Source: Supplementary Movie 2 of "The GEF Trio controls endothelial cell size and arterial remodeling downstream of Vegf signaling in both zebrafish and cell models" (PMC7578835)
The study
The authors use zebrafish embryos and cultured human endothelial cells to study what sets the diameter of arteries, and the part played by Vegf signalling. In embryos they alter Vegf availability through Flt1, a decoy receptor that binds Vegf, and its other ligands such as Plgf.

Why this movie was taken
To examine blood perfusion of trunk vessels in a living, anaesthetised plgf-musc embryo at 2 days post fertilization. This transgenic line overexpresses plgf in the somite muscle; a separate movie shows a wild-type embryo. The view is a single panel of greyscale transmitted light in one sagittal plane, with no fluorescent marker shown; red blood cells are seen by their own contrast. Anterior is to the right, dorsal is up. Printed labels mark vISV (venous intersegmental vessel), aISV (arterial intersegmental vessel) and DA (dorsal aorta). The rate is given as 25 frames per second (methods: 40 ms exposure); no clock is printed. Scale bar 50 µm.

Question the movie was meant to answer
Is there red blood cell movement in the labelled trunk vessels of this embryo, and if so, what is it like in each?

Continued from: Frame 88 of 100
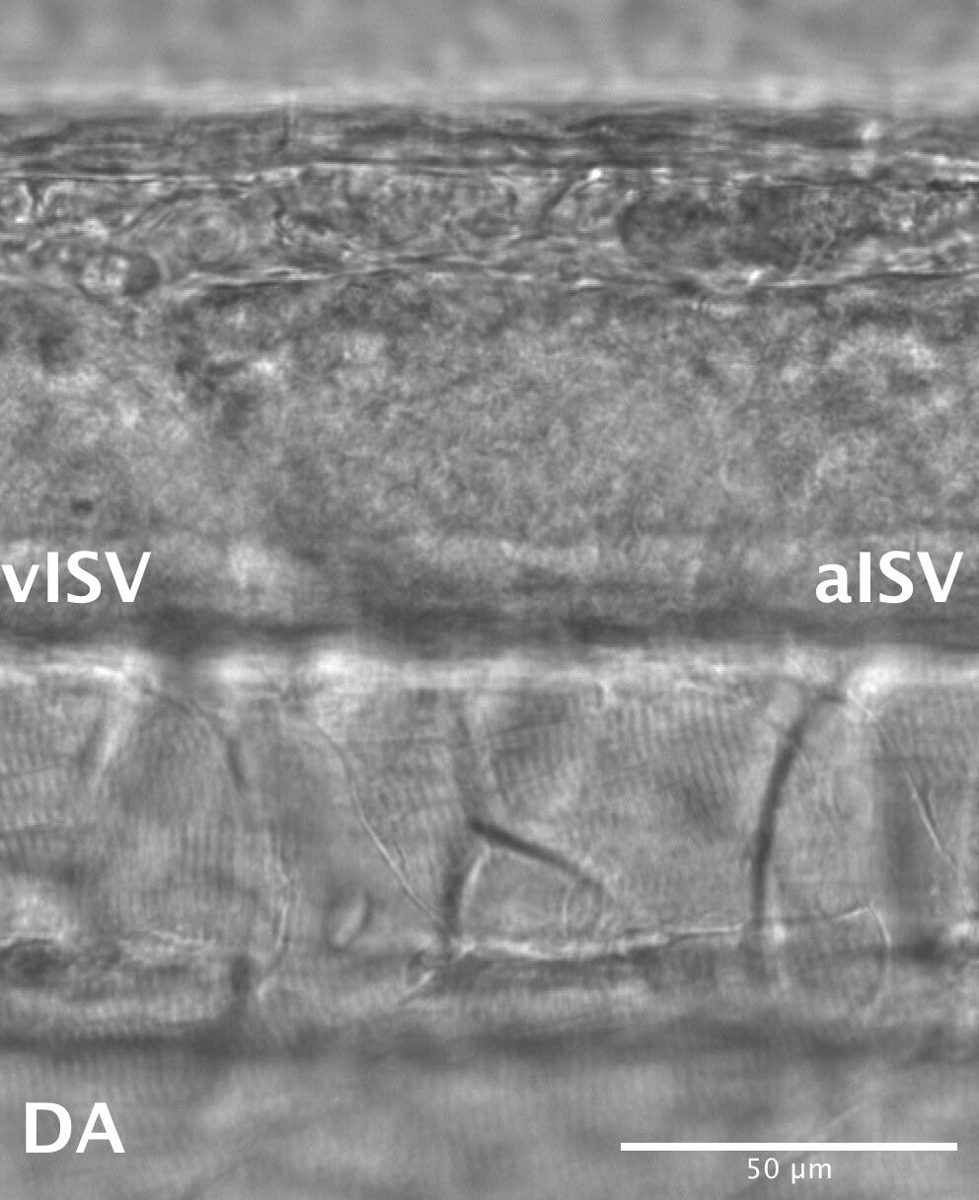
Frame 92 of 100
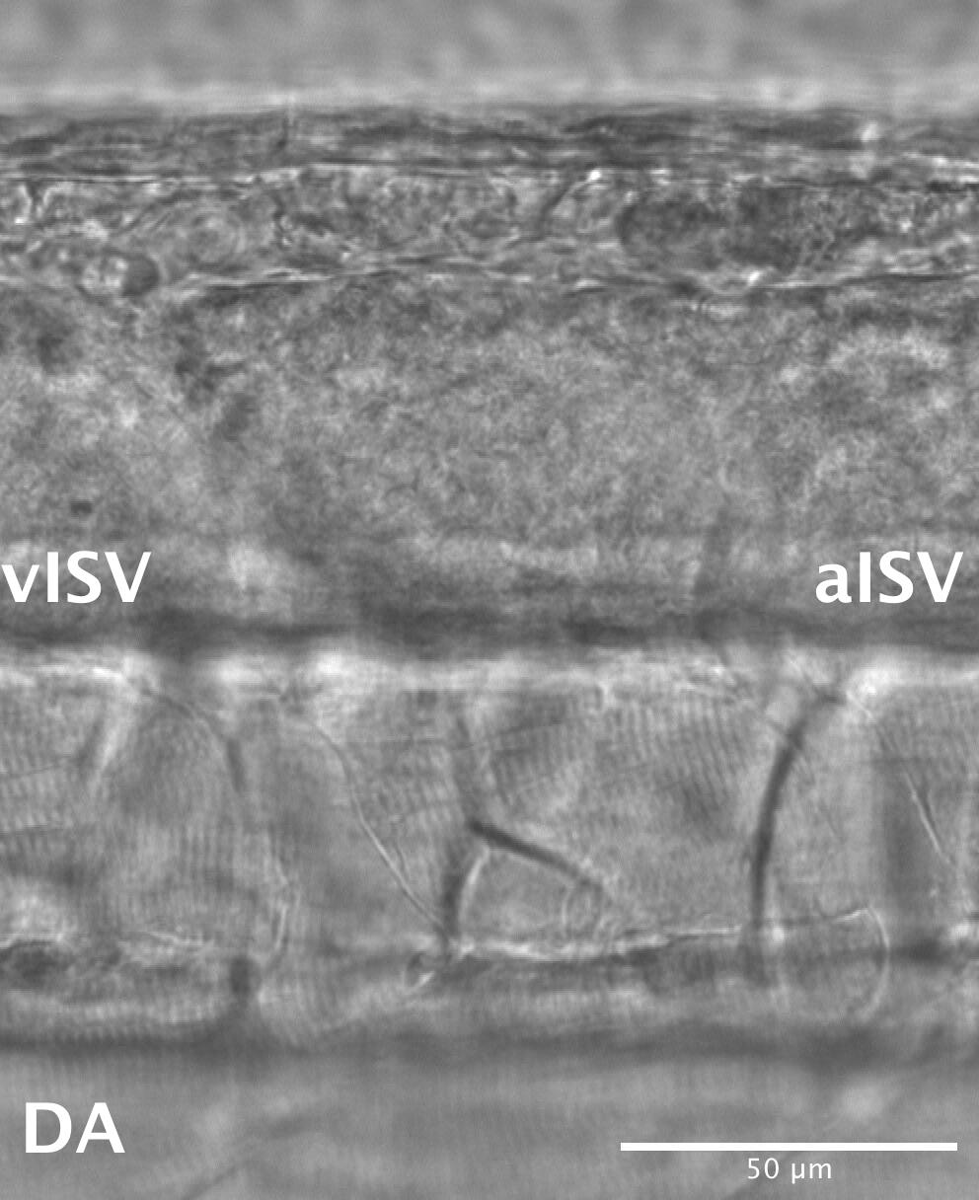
A fresh heartbeat sweeps the waiting aISV cells into the dorsal half of the vessel. The column that had been climbing at about 30 µm/s crosses the dorsal notochord border and accelerates to 200 µm/s or more. Its cells merge into the oblique streak that becomes clear beside the spinal cord, just tailward of the aISV label, over the last 0.08 s. The change of speed, several-fold within about 0.1 s, explains how cells recently low in the vessel can already be here. The dorsal aorta accelerates tailward at the same time, to about 500 µm/s, and again outruns the sampling.

On the venous side, the slender profile between the arched edges moves on within 40–80 ms and fades near the aortic roof, probably toward the cardinal vein. In the dorsal vISV, the two cells that had been drifting beneath the dorsal edge of the spinal cord turn down into the vein, the leading one at over 200 µm/s by the end. The pulse thus reaches artery, connecting vessel and vein almost together, as expected in a short, continuous loop.

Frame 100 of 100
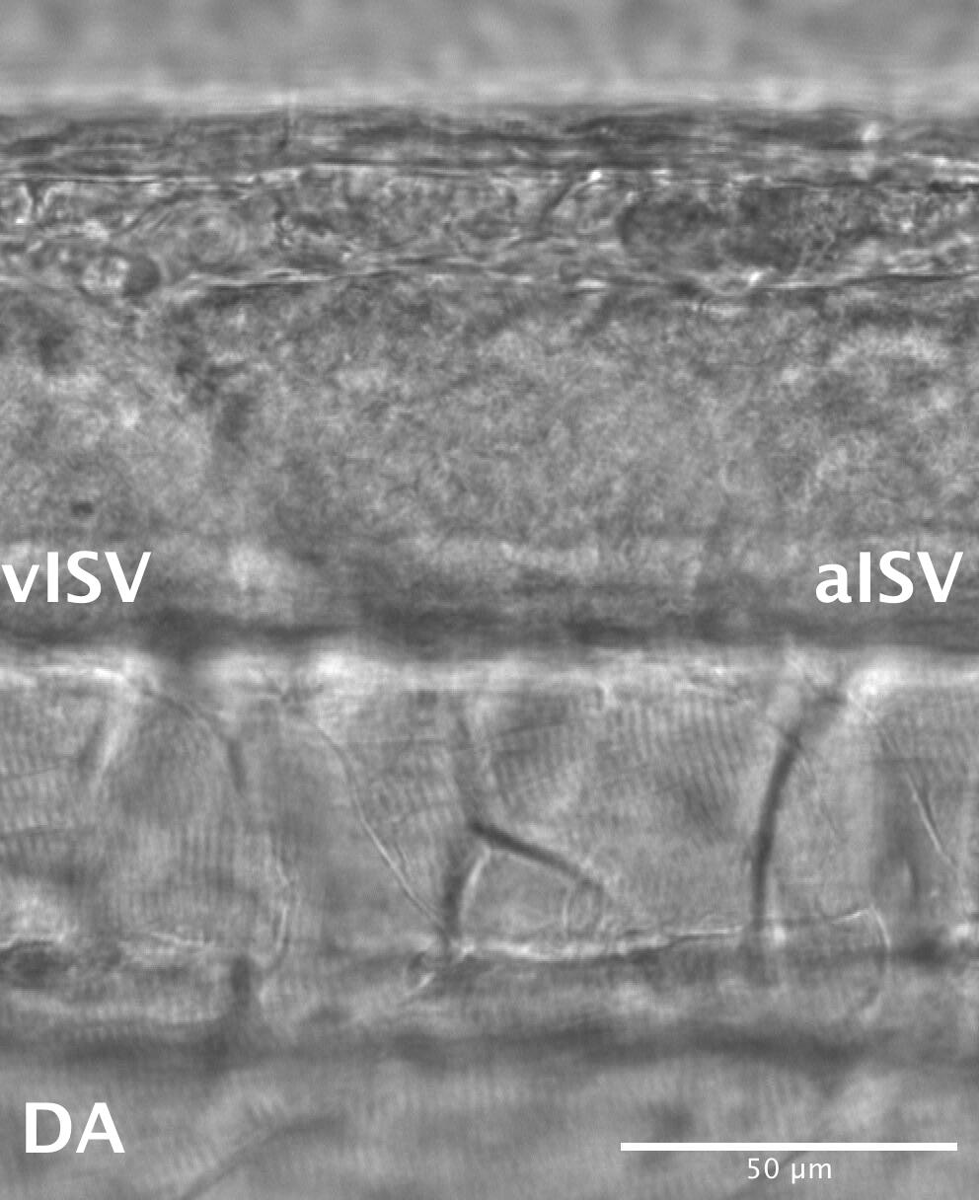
The circulation is still running as the movie ends, with the last heartbeat beginning to fade. The dorsal aorta runs tailward at around 500 µm/s early on, then slows to about 90 µm/s. The streak in the dorsal aISV does not stay: it is a train of red cells that rounds the bend and runs off tailward in the dorsal longitudinal vessel. Two more cells then rise into the dorsal aISV at about 150–200 µm/s, and a slender profile about 10 µm long enters beneath the label at the very end. Cells reaching the vISV early in the interval pass down beside the spinal cord as fast streaks.

Overall, all three labelled vessels are perfused, and in step with the heart. The aorta flows tailward in pulses about 0.88 s apart and nearly stops between them. The aISV carries cells dorsally and the vISV ventrally, from a few tens of micrometres per second in the pauses to 200–300 µm/s in the surges, without stopping. In the pauses the ventral aISV is slower than its dorsal half and has held two cells abreast. A wide lumen there would explain both, but no diameter is marked here.

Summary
The trunk circulation is a pulsing loop: the DA carries blood tailward, the aISV takes red cells dorsally, the dorsal longitudinal vessel links the limbs, and the vISV drains them ventrally, toward the cardinal vein. In this plgf-overexpressing embryo, red cells moved through the whole loop during the roughly 4 s recorded, while the muscle stayed still.

DA flow was tailward and strongly pulsatile, around 400–500 µm/s or more in the surges (near 0–0.3, 1.0–1.2, 1.8–2.0, 2.6–2.9 and 3.5–3.8 s) and almost still in the pauses (near 0.6, 1.5, 2.4 and 3.3 s). The period is about 0.88 s, or 68 beats per minute. Cells in the dorsal aISV, the longitudinal vessel and the vISV surged at 200–300 µm/s and slowed to roughly 40–100 µm/s, but kept moving. The vISV was fed from two sides: from the aISV, and from the dorsal vessel on its tail side.

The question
Yes, red cells move in all three labelled vessels. In the DA they move tailward with each heartbeat and nearly stop between beats (compare frames 15–20, 37–41, 59–62 and 81–84 with the frames around them); peak speed outruns 40 ms sampling and is only approximate. In the aISV they move dorsally throughout: slowly in the ventral half during pauses (20–60 µm/s, frames 15–23, 57–65, 78–88), and at 200–300 µm/s when a beat sweeps them past the spinal cord (frames 1–5, 27–30, 51–54, 68–71, 91–94). In the vISV they move ventrally, singly or two abreast, with the same pulse.

In the companion wild-type movie the beat is faster (about 0.48 s) and the aorta never drops below roughly 115 µm/s. With one embryo each and different heart rates, that difference cannot be assigned to Plgf. Anaesthesia is one alternative: tricaine lowers aortic cell speed dose-dependently at two days (PMC1955438).

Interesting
First, in the same pause the ventral aISV is about half as fast as its dorsal half (about 30 against nearly 60 µm/s around frame 86), and a pair of cells climbs it partly side by side (frames 57–66). No branch is seen between the two stretches, so a wider ventral lumen is the simplest reading; confidence is moderate. It fits the companion movie of the same line, where an aISV outlined by labelled endothelium holds several red cells at once. Lumen diameters with cell speeds, in both genotypes at matched heart rates, would test it.

Second, the aorta stops between beats while the small vessels keep flowing. Recoil of stretched vessels and the venous pressure difference could sustain this; confidence in the observation is high, in the cause low. Imaging wall motion with flow at a higher frame rate would test it.

Third, the tail-side stream into the vISV sometimes surges later than the stream from the aISV (frames 1–8 and 65–71). A later pulse or competition at the junction could explain it; confidence is low. Tracking labelled cells on both sides over many beats would separate these.

